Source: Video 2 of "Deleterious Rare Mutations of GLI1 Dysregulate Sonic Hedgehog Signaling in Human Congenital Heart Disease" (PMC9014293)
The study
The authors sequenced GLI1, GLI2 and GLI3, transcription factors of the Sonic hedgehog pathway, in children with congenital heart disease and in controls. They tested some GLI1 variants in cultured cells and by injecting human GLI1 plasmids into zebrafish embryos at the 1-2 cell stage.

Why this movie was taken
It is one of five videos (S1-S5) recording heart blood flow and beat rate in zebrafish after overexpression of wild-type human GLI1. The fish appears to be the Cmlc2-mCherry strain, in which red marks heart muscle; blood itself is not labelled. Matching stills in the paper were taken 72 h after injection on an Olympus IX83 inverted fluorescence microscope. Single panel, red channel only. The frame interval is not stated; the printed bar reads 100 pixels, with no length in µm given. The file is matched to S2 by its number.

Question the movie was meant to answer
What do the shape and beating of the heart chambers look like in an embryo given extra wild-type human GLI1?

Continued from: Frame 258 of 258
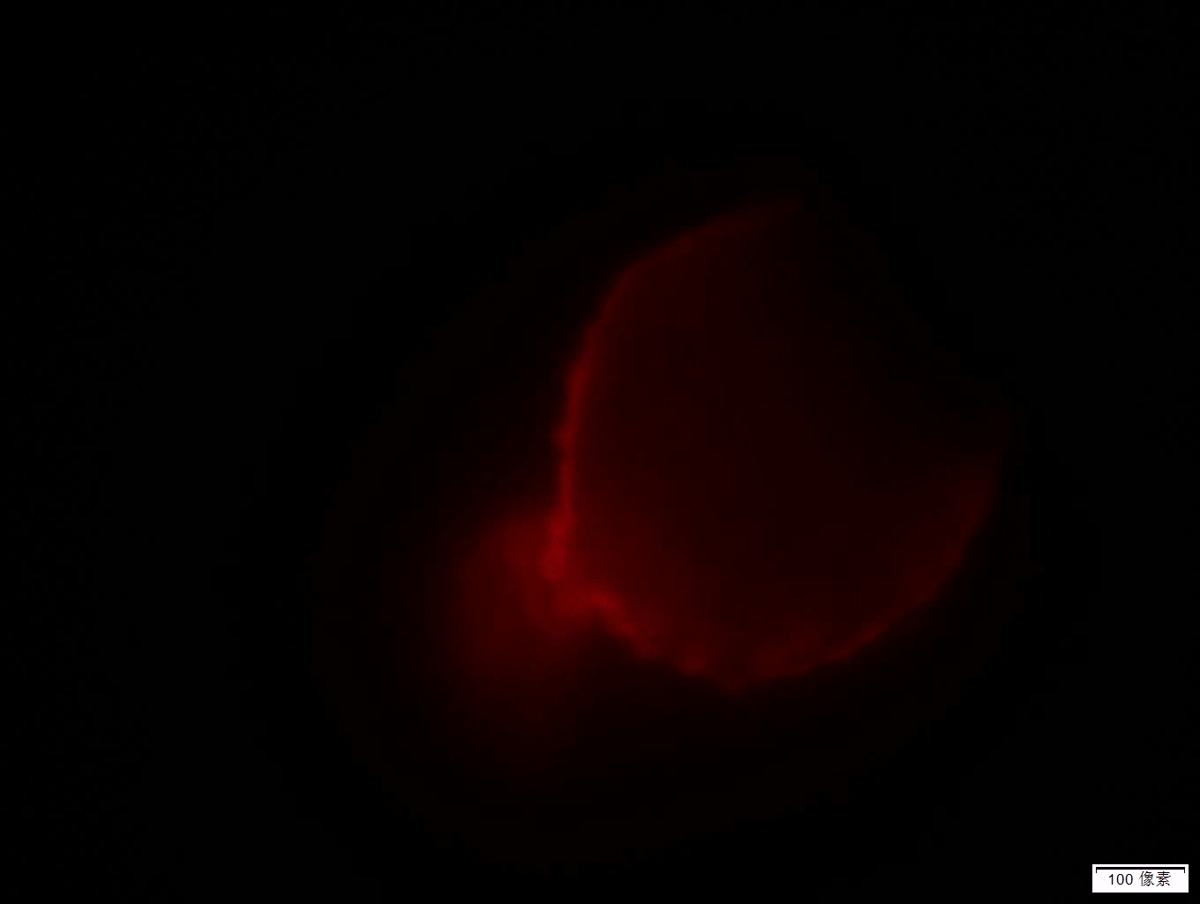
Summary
The embryonic heart works by spreading excitation through coupled muscle, so that one chamber empties into the next. Cmlc2-mCherry outlines a large, thin-walled chamber, probably the atrium, joined at a bright fold to a defocused lobe, probably the ventricle. In the first beat, the free walls began shortening at frame 4 and narrowed the inflow end by about a quarter at frame 5. Muscle beside the fold thickened at frame 6, while the far walls were already relaxing, and refilling was nearly complete by frame 10. Beats near frames 52, 67, 79, 154 and 252 followed the same order, consistent with activation from presumed inflow to canal, as mapped in other zebrafish hearts (PMC4161048). The chamber contracted 21 times (first strong inward pull at frame 5, last at 252), on average 12.35 frames apart, with no missed beat. Its relaxed width stayed within about 1% from the first third of the movie to the last. About a quarter of the frames (62 of 258) repeat the frame before, often two in a row, so abrupt onsets, brief pauses and a few seemingly small beats (frames 30, 91 and 180) are at least partly sampling effects.

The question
Partly answered. With extra wild-type GLI1, the embryo has a rounded, thin-walled probable atrium with an inward fold at the presumed canal and sustained, ordered contraction. At its fullest sampled contraction the inflow end narrows by about a quarter, the middle by 15-19%, and the part near the fold by only about 5%. The supplement calls this embryo abnormal and the one in Video S1 normal, although its caption describes all five as overexpressing GLI1. In S1 a bright, thick-walled ventricle with a visible lumen sits beside a small, dim atrium, and both change size clearly each beat. That contrast in brightness and wall supports reading the large dim chamber here as atrium. It is roughly 1.7 times wider in pixels than the S1 atrium, and its beat takes about 12 frames against about 5.5. These differences mean a larger atrium and a slower heart only if magnification and frame interval were the same. The ventricle here is never sharp enough to assess. Blood is unlabelled, so flow is only inferred. Without uninjected or control-injected siblings, no feature can be attributed to GLI1.

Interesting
First, muscle near the fold bulges outward while inflow-side muscle contracts (frames 4 and 91), and the junction moves toward the lobe by up to about 10% of the chamber's width. Displaced blood may stretch muscle not yet activated. Confidence is moderate: the whole heart also shifts between beats around frames 65-113, but only by 1-2%. Fast light-sheet imaging with calcium and red-cell reporters would test it.

Second, the chamber is large and stays large throughout contraction in this plane. This could mean dilation, weak shortening or obstructed outflow. A similar maximum narrowing recurs in many beats sampled at different phases, so a missed minimum is less likely to be the whole explanation, but out-of-plane shortening remains possible. Confidence that emptying is poor is low to moderate. In other work, raised Hedgehog signalling increases atrial and ventricular cardiomyocyte number (PMC12863301), so extra muscle cells are another possible route to a big chamber. High-speed volumetric imaging of stage-matched, control-injected siblings, with cardiomyocyte counts, would separate these.

Third, intervals range from 10 to 15 frames up to about frame 168, including three of 14 in a row, then are exactly 12 to the end. Pacemaker rate may have fluctuated, but repeated frames and uneven recording are at least as likely. Confidence in the timing pattern is moderate, and in true arrhythmia low. Timestamped recordings with voltage or calcium imaging at the sinus venosus would decide.

